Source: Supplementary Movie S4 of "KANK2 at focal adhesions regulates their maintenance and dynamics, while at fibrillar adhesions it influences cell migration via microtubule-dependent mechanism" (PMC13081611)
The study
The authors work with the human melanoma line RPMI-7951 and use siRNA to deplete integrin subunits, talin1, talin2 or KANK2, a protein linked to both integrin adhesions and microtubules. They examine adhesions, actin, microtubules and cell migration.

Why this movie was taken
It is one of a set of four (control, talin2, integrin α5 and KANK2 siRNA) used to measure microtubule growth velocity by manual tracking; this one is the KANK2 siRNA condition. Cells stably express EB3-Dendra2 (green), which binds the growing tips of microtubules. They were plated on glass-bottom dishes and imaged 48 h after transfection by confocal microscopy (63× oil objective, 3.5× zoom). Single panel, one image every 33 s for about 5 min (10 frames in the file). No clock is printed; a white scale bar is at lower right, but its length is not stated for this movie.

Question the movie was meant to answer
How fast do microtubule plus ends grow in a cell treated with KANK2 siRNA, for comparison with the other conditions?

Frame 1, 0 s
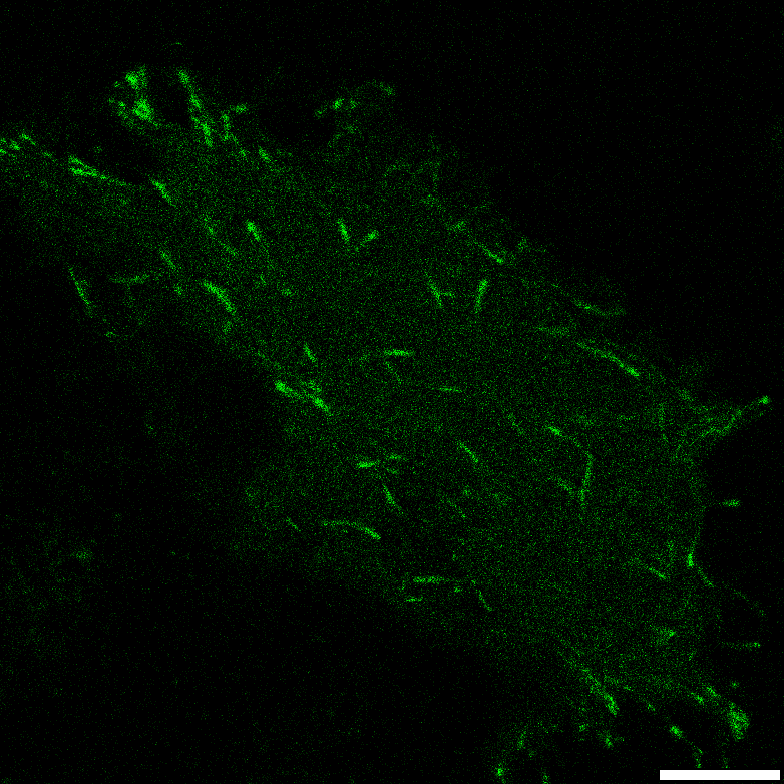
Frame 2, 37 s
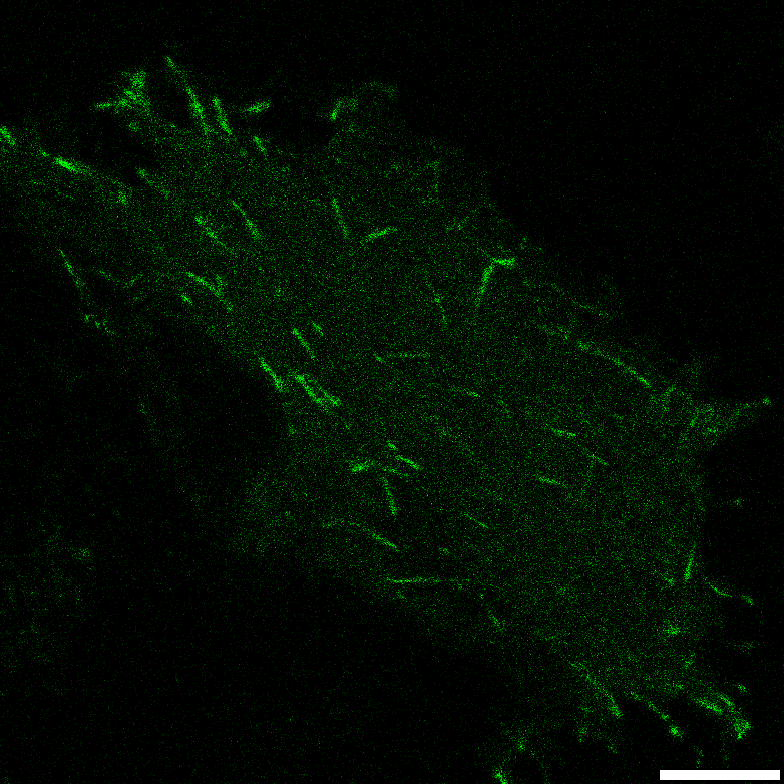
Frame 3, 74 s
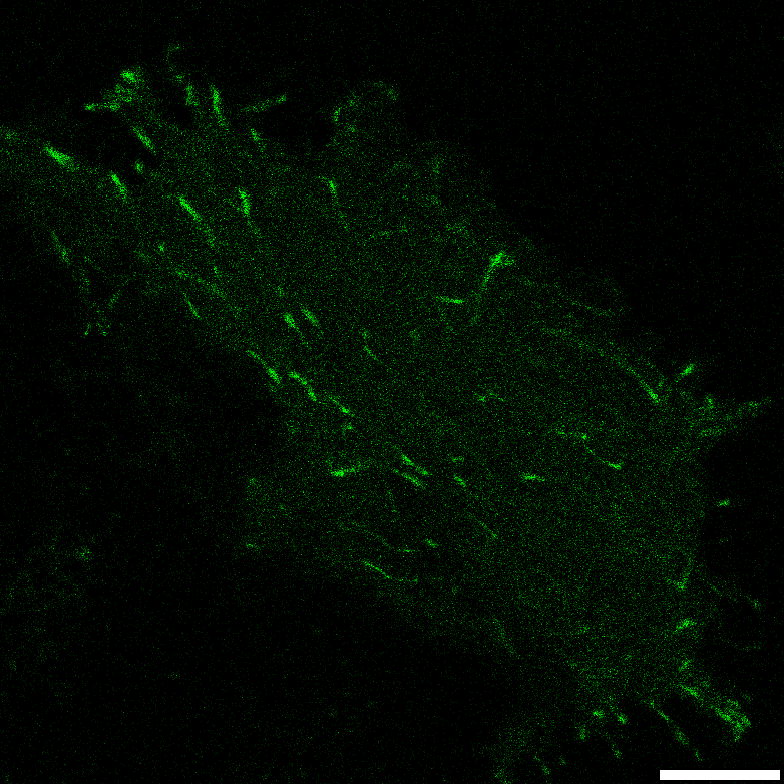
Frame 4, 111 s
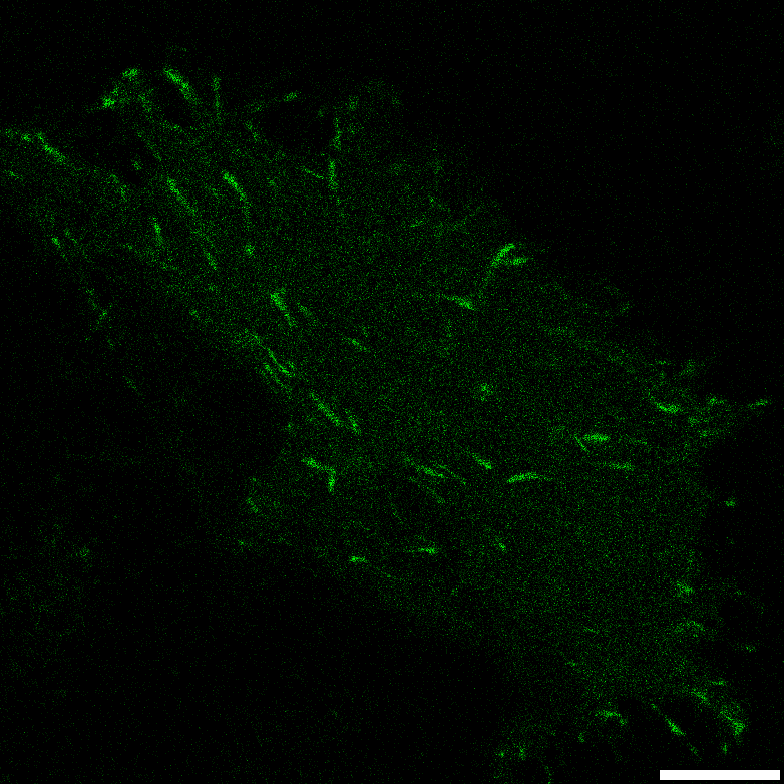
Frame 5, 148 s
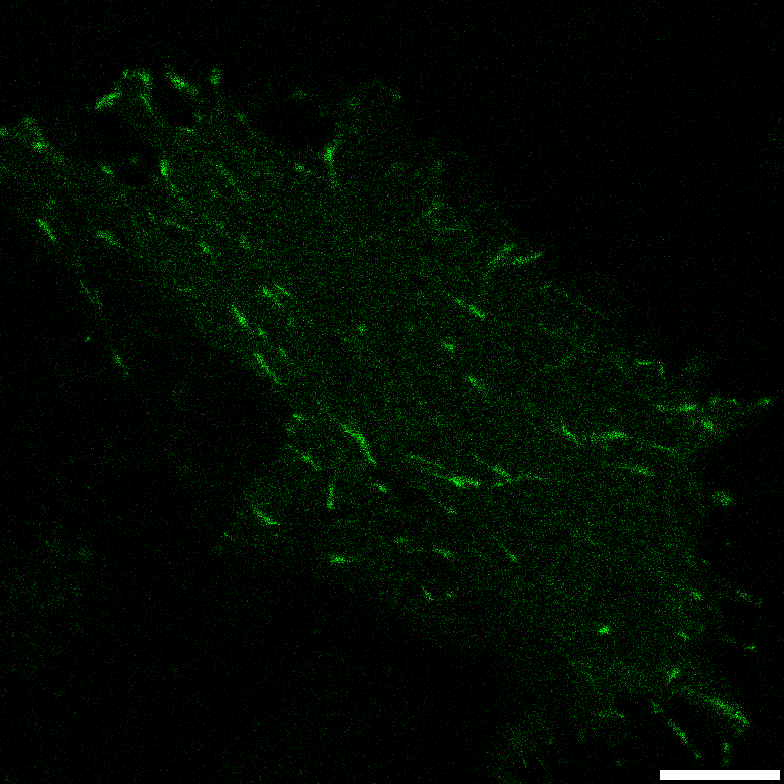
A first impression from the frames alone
Comets are as long as, or longer than, the step a tip makes between images. Seen: many EB3 comets span a large fraction of the scale bar, yet tips followed through consecutive images advance by a median of only about 0.14 bar, so tails often overlap ground held one image earlier. Established: comet length scales with growth speed multiplied by EB3 residence time, which is normally seconds. Inference: EB3 dissociates or the lattice matures unusually slowly in these cells (expression level, temperature, altered GTP-hydrolysis kinetics), or scan averaging smears tips, or tips make pauses and bursts that sparse sampling averages into a low speed.

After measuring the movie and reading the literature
Slow microtubule tips with ordinary-length EB3 comets
In one KANK2-siRNA cell, most of the microtubule tips that could be followed moved forward less than the length of their own EB3 comet in 33 s, so the comet mark seems to last about half a minute instead of seconds; the cause is untested and may well be technical, such as a cool stage.

A growing microtubule carries a young-lattice cap that EB3 marks as a comet. Its length is growth speed multiplied by lattice maturation time, normally seconds. The first reader saw comets longer than the step between images, implying very slow maturation.

First, what cannot be tested here: no stage temperature, dwell settings or fast imaging are available, so the cause stays open. One cell per condition was available.

The observation holds in this one cell. In 85 of 91 progressive tracks the comet is at least as long as the step, and in 75 of 91 after removing 10 px of filter widening. The median step is 16 px, 0.13 of the bar. Those 91 tracks are a subset of 203 comets, and the 60 px search leaves out very fast tips. Chance does not explain them: a sideways-displaced search gives 10% progressive tracks against 45%, and implanted comets stepping 55 px were recovered 76% of the time. Dividing decay length (19-20 px) by mean step gives about 36 s.

Some measurements are weaker or contrary. The bright end leads in only 58 of 91 tracks, and length does not follow step. A centroid estimate gave only 2.6 px per image. By the stricter decay length, 66 of 91 steps are shorter, and a quarter or more of comet pixels are clipped to black.

It repeats in none of three other movies. The α5 cell has comets of equal size that barely match above chance (47% against 41%), although implants there were recovered. Control and talin2 cells have static coated shafts, so they are uninformative.

The odd quantity is speed. If the bar is 8-10 µm, decay is 1.3-1.6 µm, near the published 1.25 µm, but growth is about 2 µm/min rather than 14-20 at 37 °C. I infer a global slowing of growth and maturation, perhaps a cool stage: the Methods passage states no imaging temperature. High EB3 is the main rival. Slow EB3 dissociation is the wrong mechanism, since EBs dwell under a second. Smear adds at most one step and does not predict the tail. Rapid pauses or a wrong interval remain possible.

The paper shows the short KANK2 step in Fig. S8 and plots relative velocity in Fig. 7F; I saw no comet length or cap lifetime in the passages read. KANK2 is not implicated: the paper reports KANK2 cells as faster than control. I judge this real in one cell and probably technical.

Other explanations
1. EB3-Dendra2 level (about 20%, within the 65%). For: stable overexpression; shafts coated in control and talin2. Against: this cell has crisp comets and little shaft label; EBs shorten the life of their own site in vitro. Level untested.
2. Slow EB3 dissociation as worded by the first reader (under 5%): EBs dwell under a second; the site's life sets the comet. Altered hydrolysis or maturation as a specific change: possible, untested (about 10%).
3. Scan smear as main cause (under 10%). A 33 s exposure adds at most one step (16 px); after subtracting 10 px filter widening and 16 px smear from the 38 px median, about 12 px would remain, so smear could reduce but not fully create the comet; the mean front is sharp (sigma 4 px) with a 19 px tail behind, which a box smear does not give. In α5, if tips do step about 72 px with the same settings, a sigma of 5 px caps smear near 8 s (inference). Dwell settings untested.
4. Pauses and bursts faster than 33 s (about 10%): compact steps, only 7 static comets and no step-to-step correlation (rho 0.06) give no support, but cannot exclude it.
5. False links: rejected for the population; roughly 10% of comets give a progressive track by chance, so perhaps 20 of the 91 are false (my estimate).
6. Wrong interval (about 5-10%): the group's earlier study used 13 s, which would give about 5-6 µm/min and a lifetime near 14 s.
7. KANK2-specific effect: untestable with one cell; the paper reports KANK2 cells 1.46x faster than control, opposite in direction.

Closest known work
Nearest opened: PMC8606533 (passages), EB3 comets in HT1080 at 37 °C. Same: comet decay, length about 1.25 µm, speed compared with length. Differs: 14-20 µm/min and decoration time about 2 s, against about 2 µm/min and about 36 s here; it finds a length-speed correlation (up to 0.47), I do not. What is left as new: only the slow-tip, ordinary-length combination in one RPMI-7951 cell, unexplained.
PMC13322201 (opened, passages): EB1 length scales with growth rate, slope changes over the cell cycle; 37 °C, about 7 frames/s.
PMC3368265 (opened, passages): EB sites last several seconds, EB dwell under a second.
PMC10353188 (opened, passages): same group and probe, 13 s interval, relative velocities.
PMC7018511 (abstract only): slower GTP hydrolysis extends caps in vitro.
PMC4154291 (abstract only): KLP10A loss slows EB1 turnover without changing growth rate in fly oocyte spindles.

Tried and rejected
Centroid shift of averaged profiles: 2.6 px per image, below the matched step because single-comet polarity mixes directions and the window is broad. Difference maps at 2-3 images: no clean shift. Length vs step: no correlation. Speed drift over the run: none. α5 step: not measurable, only shown not to be a matchable small step. Sideways-displaced search: rules out chance for most tracks. Temperature literature: nothing direct.

